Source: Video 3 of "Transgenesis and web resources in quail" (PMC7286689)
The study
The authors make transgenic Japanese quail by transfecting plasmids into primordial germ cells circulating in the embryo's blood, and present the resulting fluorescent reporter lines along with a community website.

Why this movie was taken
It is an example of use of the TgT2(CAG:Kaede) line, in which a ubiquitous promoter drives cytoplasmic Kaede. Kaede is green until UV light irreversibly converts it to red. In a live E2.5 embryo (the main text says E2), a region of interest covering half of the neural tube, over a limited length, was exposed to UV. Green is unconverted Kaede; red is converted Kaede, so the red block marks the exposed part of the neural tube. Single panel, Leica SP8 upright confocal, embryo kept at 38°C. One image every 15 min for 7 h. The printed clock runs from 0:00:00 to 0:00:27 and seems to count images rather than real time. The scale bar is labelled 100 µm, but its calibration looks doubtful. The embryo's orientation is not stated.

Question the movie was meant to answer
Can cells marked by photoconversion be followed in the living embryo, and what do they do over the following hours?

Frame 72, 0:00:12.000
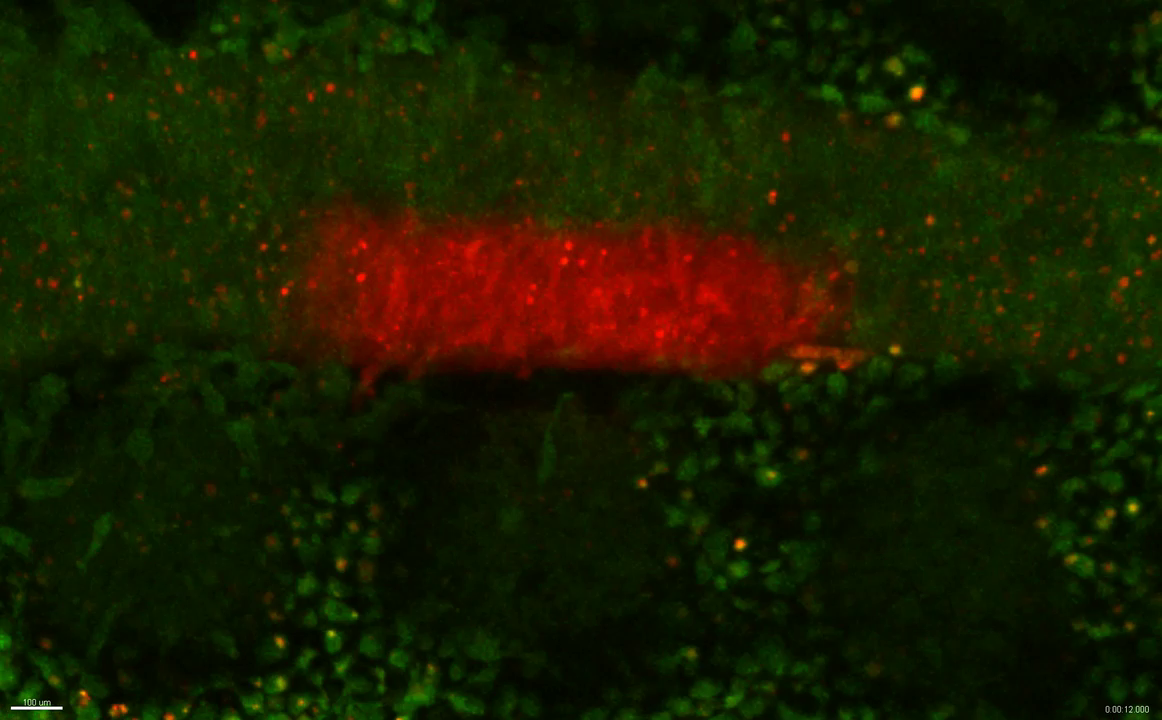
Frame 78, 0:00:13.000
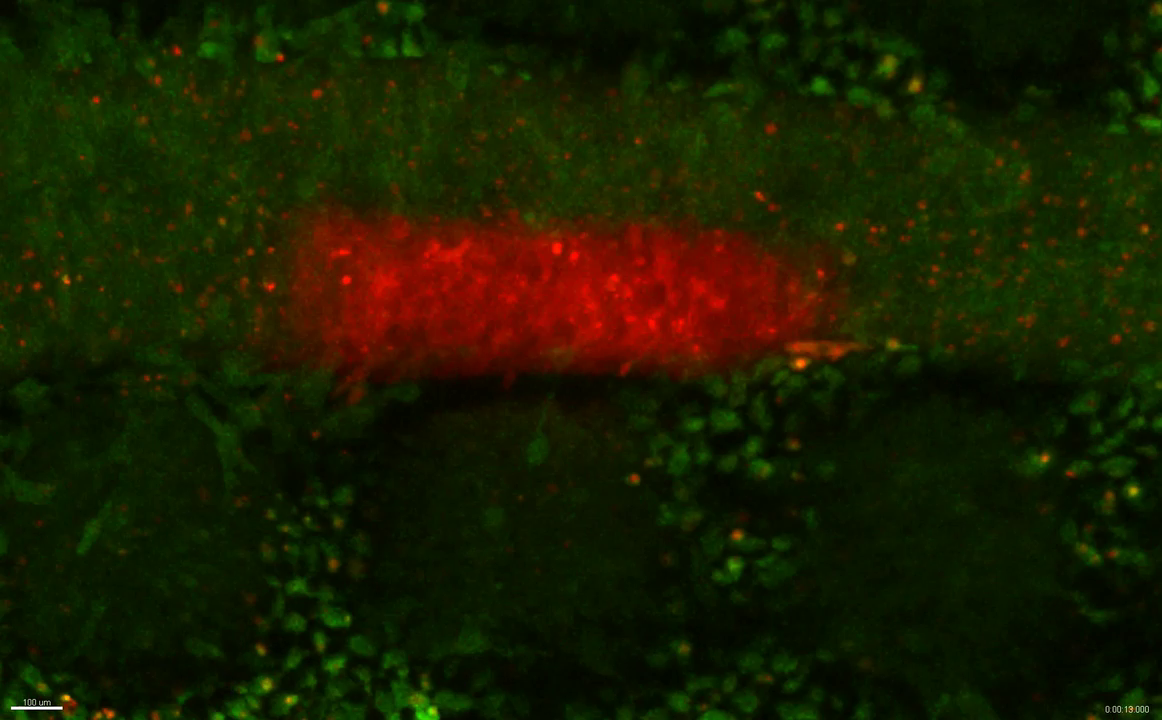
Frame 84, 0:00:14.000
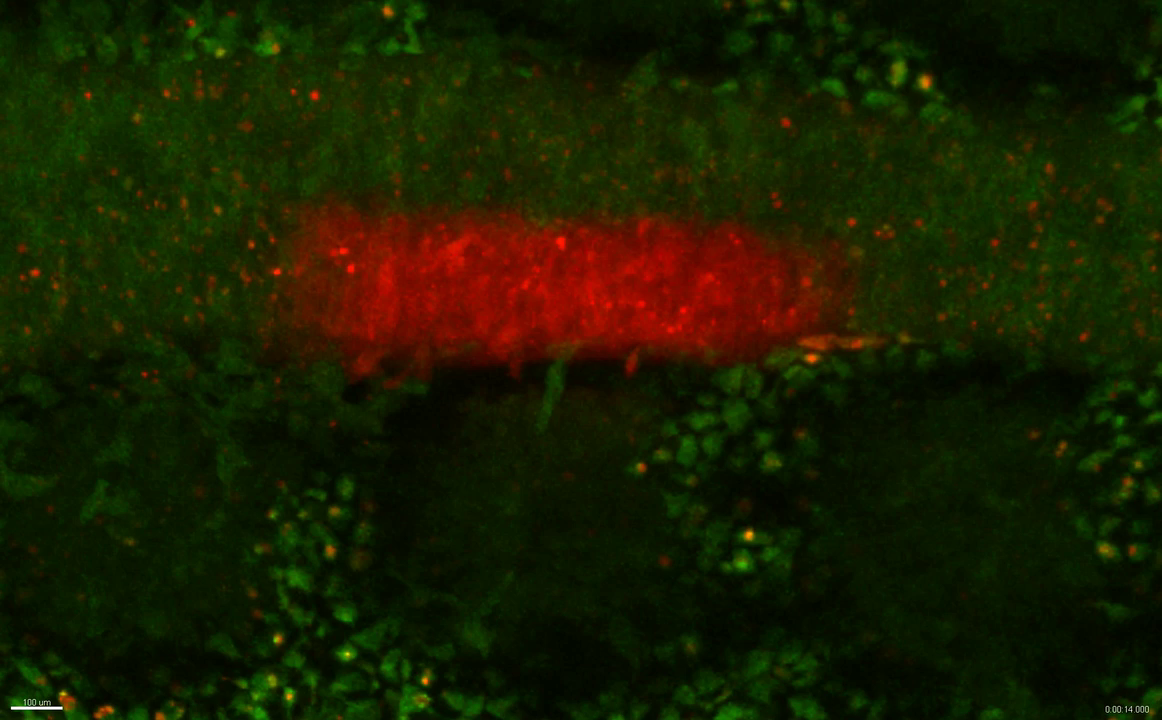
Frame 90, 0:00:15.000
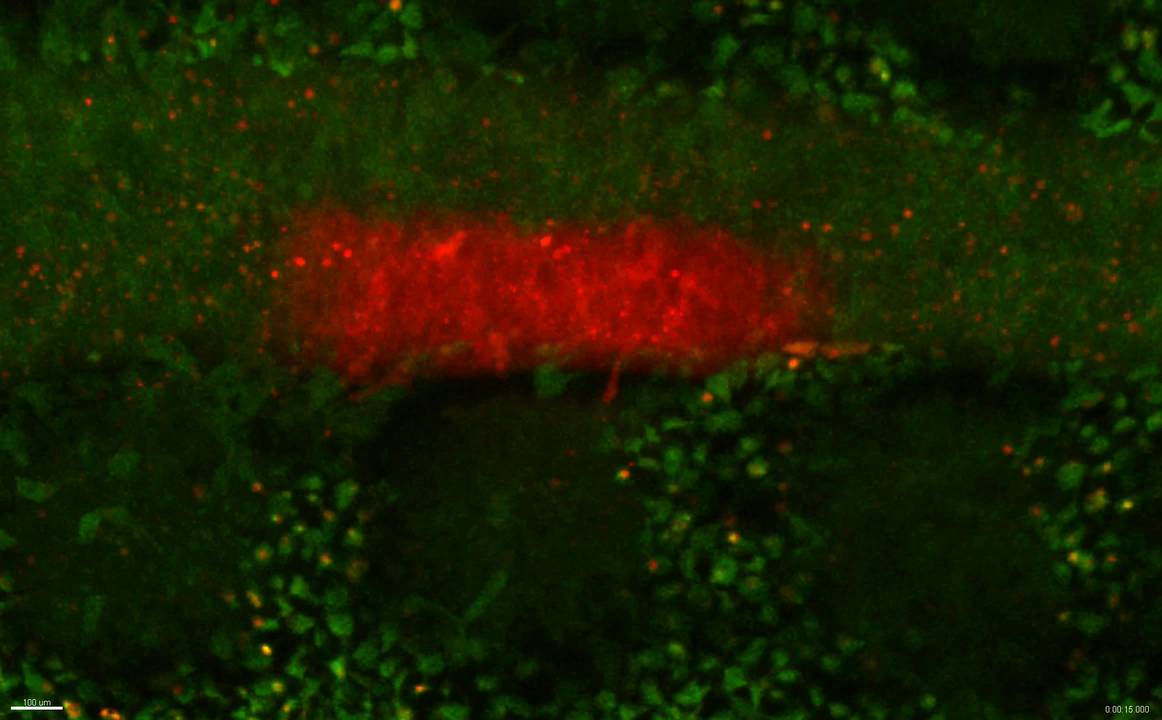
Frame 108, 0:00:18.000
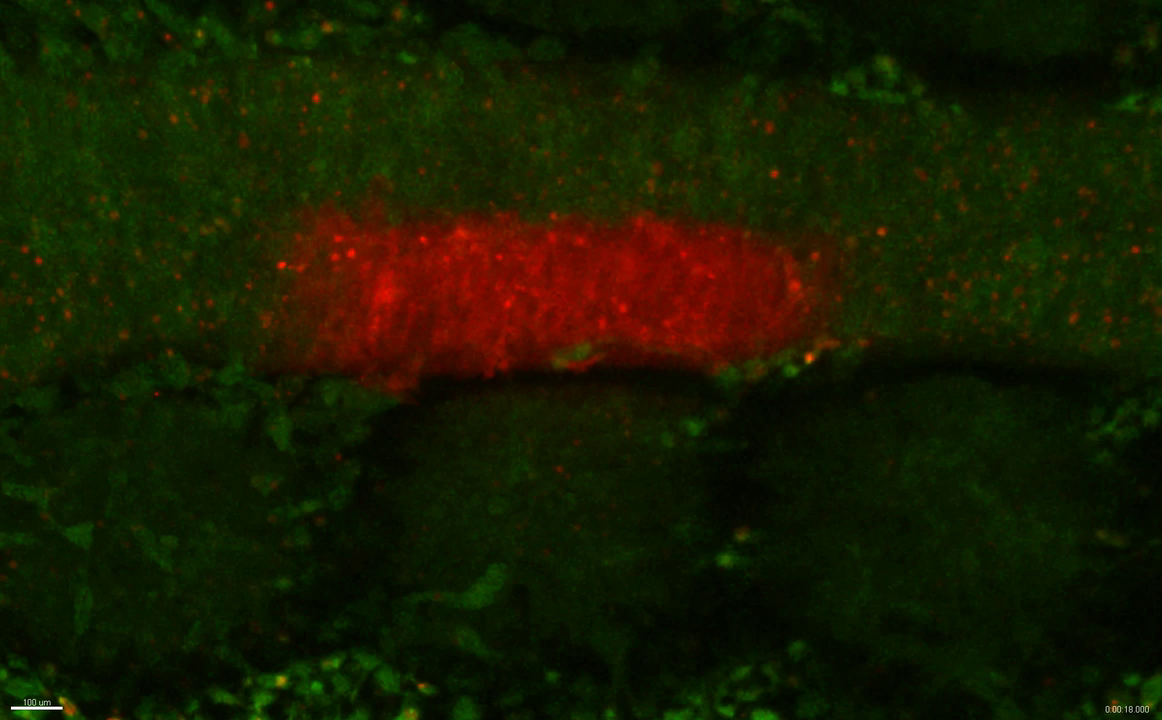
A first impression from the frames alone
An unmarked motile cell crawls toward the neural tube and docks on its basal surface. Frames: an unmarked spindle over the somite points a thin process at the tube (72-75), shortens to a teardrop (78-80), spans the cleft (84), then sits as a compact cell against the marked edge (90-98) and flattens there (103-108). Its lack of dominant converted signal argues against origin in the exposed block. Established: newly emigrating crest moves away from the tube overall, whereas angioblasts later surround the tube. Inference: it may be an angioblast starting the perineural plexus, or crest or mesenchyme returning to the basal lamina. The tubeward direction is what the background does not explain.

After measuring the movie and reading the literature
One unmarked cell crosses to the neural tube
In one living quail embryo, one unmarked elongated cell over a somite appears to send a thin process toward the neural tube and cross the gap in about an hour to reach the tube's edge; its identity is unknown, and other unmarked cells nearby show no shared tubeward movement.

While marked neural crest begins to leave the converted block, one unmarked cell does the reverse. The movie holds 28 independent images, each repeated about six times, so this event rests on roughly eight images from one embryo. Faint over the somite at images 10-11, the cell is a spindle at image 12 with a thin process into the cleft, a teardrop at 13, bridges the cleft at 14, is compact at 15-16 and lies along the edge at 17-18. Its centre goes from 111 and 110 px to 78, 83, 32, 20, 19, -1 and 5 px from the tube edge. Edge and landmark move far less, so drift is not the cause. Its red signal is near background until it overlaps the marked edge at image 14.

Several results limit the claim. A flat green patch at the docking place, seen by eye at images 7 and 11-13, passes a strict test only at 12-13, so it may be a resident cell or the cell's own process. After image 15 the two cannot be separated, so lasting docking by the same cell is not proved. Over the three somites, 15 linked tracks split 7 toward and 8 away with small shifts; the linker missed both cells described here, but it gives no support for a general tubeward stream. A probable second event over the next somite depends on joining images 24 and 26.

The leading identity is an angioblast beginning the perineural plexus, about 40%. Reviews place that plexus around E3 in birds, built by migrating mesodermal angioblasts, and quail endothelial cells have been filmed moving medially at an earlier stage. Branching cords at the lateral somite border fit a vascular source. But there is no marker, and absence of converted protein excludes only an origin in the exposed block after exposure. Returning crest is nearly as likely; one marked process is itself put out and withdrawn. Depth is unknown.

The paper mentions only converted crest moving away. Fig. 3H appears to show this cell in the cleft, unmarked by arrowheads; the reporting form adds nothing. Videos 1 and 2 cannot test it.

Verdict: one tubeward crossing is seen, with one more probable. Mechanism, identity and docking target are untested. It is most likely an ordinary event caught live, worth a QH1 and HNK-1 check.

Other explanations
1. Unmarked neural crest that left before exposure or from an unconverted level and turned back (about 35%). For: unmarked elongated cells lie over the left somite by images 4-13 and marked cells begin to leave the block at images 10-12; one marked process is put out at images 14-16 and gone by 17. Against: it appears about 110 px from the tube, and the probable second cell appears laterally first.

2. Somite-derived mesenchyme or an early macrophage (about 12%). Nothing here excludes it; QH1 would not separate macrophages from angioblasts (PMC4293145).

3. Different cells entering a shifting focal plane (about 13%). For: bright cells between somites come and go, images 10-11 are faint. Against: spindle, teardrop and bridging cell (images 12-14) share x within about 15 px while edge and landmark stay put.

4. Drift alone: excluded by edge-referenced distances.

5. Cell from the converted block: not supported, red is near background at images 10-13.

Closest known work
Nearest: PMC7793711 (opened, passages), review: avian perineural plexus around E3 forms by migration of mesodermal angioblasts; single angioblasts can invade the avian spinal cord (citing Kurz 1996). Left as new: only the live track of one (possibly two) unmarked cell(s), if it is an angioblast at all.

PMC2939056 (opened, passages): live Tie1:H2B-eYFP quail, endothelial cells biased lateral-to-medial at trunk level, HH9-13. Same species and direction; differs in nuclear label, earlier stage, and aorta as the target.

PMC10495111 (opened, passages): in chick and zebrafish, dermomyotome-derived endothelial cells migrate to the dorsal aorta; a somitic source of motile endothelium, different target.

PMC4293145 (opened, passages): fixed quail/chick cords, later stage, sporadic QH1-positive cells.

PMC6107556 (opened, passages): live chick somites, concerted rostro-medial movement within the somite.

PMC4893160 (opened, passages): zebrafish trunk crest leader repolarises backward after ablation of followers; relevant to rival 1.

PMC2679888 (Kurz 2009): could not be opened.

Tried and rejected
Whole-field registration was unstable (84 px shift at image 25), and a first edge measurement used a wrong window; distances were redone from the local edge. Second-cell segmentation by threshold and ridge filter was fragmentary; the ridge filter also gives 91-178 px blobs in plain somite, so only pieces above about 200 px, checked by eye, were relied on. Automatic linking of all flank cells missed both described cells, so its lack of large movements is not evidence of absence. The idea that the cell homes to a resident cell was downgraded after the strict edge test. Whether it enters the tube cannot be told in one plane.

